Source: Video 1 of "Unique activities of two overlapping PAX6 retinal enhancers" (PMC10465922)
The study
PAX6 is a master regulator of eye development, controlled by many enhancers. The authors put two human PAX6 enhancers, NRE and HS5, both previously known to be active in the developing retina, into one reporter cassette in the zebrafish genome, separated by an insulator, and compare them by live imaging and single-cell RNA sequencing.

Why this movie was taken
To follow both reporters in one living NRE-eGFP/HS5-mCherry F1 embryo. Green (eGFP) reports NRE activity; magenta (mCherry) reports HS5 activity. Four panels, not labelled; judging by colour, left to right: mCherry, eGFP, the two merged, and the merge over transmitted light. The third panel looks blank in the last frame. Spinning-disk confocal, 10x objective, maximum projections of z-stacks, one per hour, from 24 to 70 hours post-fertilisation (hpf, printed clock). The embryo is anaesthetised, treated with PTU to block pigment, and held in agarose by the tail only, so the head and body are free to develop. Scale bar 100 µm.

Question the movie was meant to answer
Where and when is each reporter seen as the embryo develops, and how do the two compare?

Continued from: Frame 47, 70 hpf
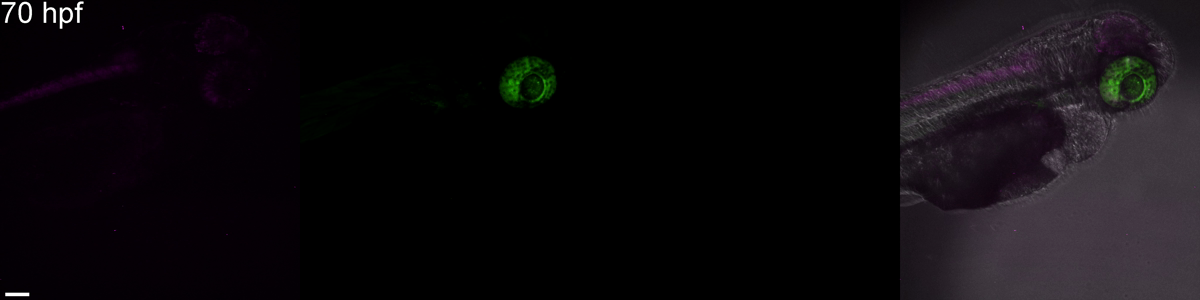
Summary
Both enhancers work in the optic cup from 24 hpf, but they divide the head differently. NRE-eGFP marks most retinal progenitors and was not convincingly seen in the brain; faint eGFP over trunk muscle and the presumed fin could be autofluorescence. HS5-mCherry marks a weaker temporal-ventral retinal domain, the snout, a compact patch that is probably caudal forebrain, and a hindbrain or spinal band, much as HS5 does in mice (PMC3248410). Retinal eGFP rises about 70% to a peak at 37-38 hpf, then falls by about 40% by 66 hpf. HS5 is steady in the retina until about 27 hpf, then fades; by the mid-50s the retina, the compact patch's peak and the posterior band have each lost roughly 70-75%. The head straightens off the yolk from 24 to about 35 hpf, and the eye grows from about 200 to 260 µm long by about 45 hpf. The brain HS5 patch disperses into an arc and spot with little change in summed signal (35-53 hpf), and dark gaps spread through the eGFP retina from about 37 hpf, as neurons are probably differentiating. The head turns slowly from about 38 to 59 hpf, briefly exposing the second eye's rim, then swings back by 66 hpf; movement between 60 and 63 hpf says little about development. By 70 hpf eGFP still fills most of the retina and rings the lens but is fading nasal-dorsally, and HS5 persists faintly in its temporal crescent, brain domain and posterior band.

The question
The movie answers this partly. Tissue and timing are clear: both reporters are on at 24 hpf and overlap in the temporal-ventral retina. NRE-eGFP then stays retina-wide through 70 hpf, rising before it dims, whereas HS5-mCherry is weaker, regional and fading in the retina but prominent in the central nervous system (24, 32, 47 and 70 hpf). Retinal cell types are not resolved, because maximum projections at 10x merge the layers. Stable proteins, possible bleaching and the rotating head blur when each enhancer switches off; the similar fade of all three original HS5 domains could reflect a shared cause. Reporter brightness cannot directly rank enhancer strength. The merged panel is blank after 24 hpf, so later overlap is read from the other panels. One embryo cannot show variability.

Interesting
1. A bright NRE-eGFP line beside the lens survives the head's turns and becomes an almost complete ring by 70 hpf. It could mean NRE activity in ciliary marginal zone stem cells. Confidence is moderate to low, since the folded cup lip would also look bright. Test: optical sections with EdU and a marginal-zone marker such as *rx2*.

2. The HS5 brain patch spreads into an arc and spot between 35 and 53 hpf while its summed signal holds. Labelled cells may migrate, or new cells may activate HS5 as the patch declines. The head was turning meanwhile, but the patch does not re-form when side view returns at 66 hpf, so the change is probably real. Test: photoconvert an HS5-driven Kaede reporter and track cells, or detect *mCherry* transcripts by in situ hybridisation.

3. Dark gaps appear in dorsal NRE-eGFP retina at about 37 hpf, spread after 47 hpf, and nasal-dorsal eGFP falls by about 30% between 66 and 70 hpf while temporal-ventral eGFP holds. Photoreceptors or other neurons may lose NRE activity, though overlying iridophores could mask signal. Confidence is low for the cause. Test: sections stained for cell-type markers, a destabilised eGFP, and embryos lacking iridophores.

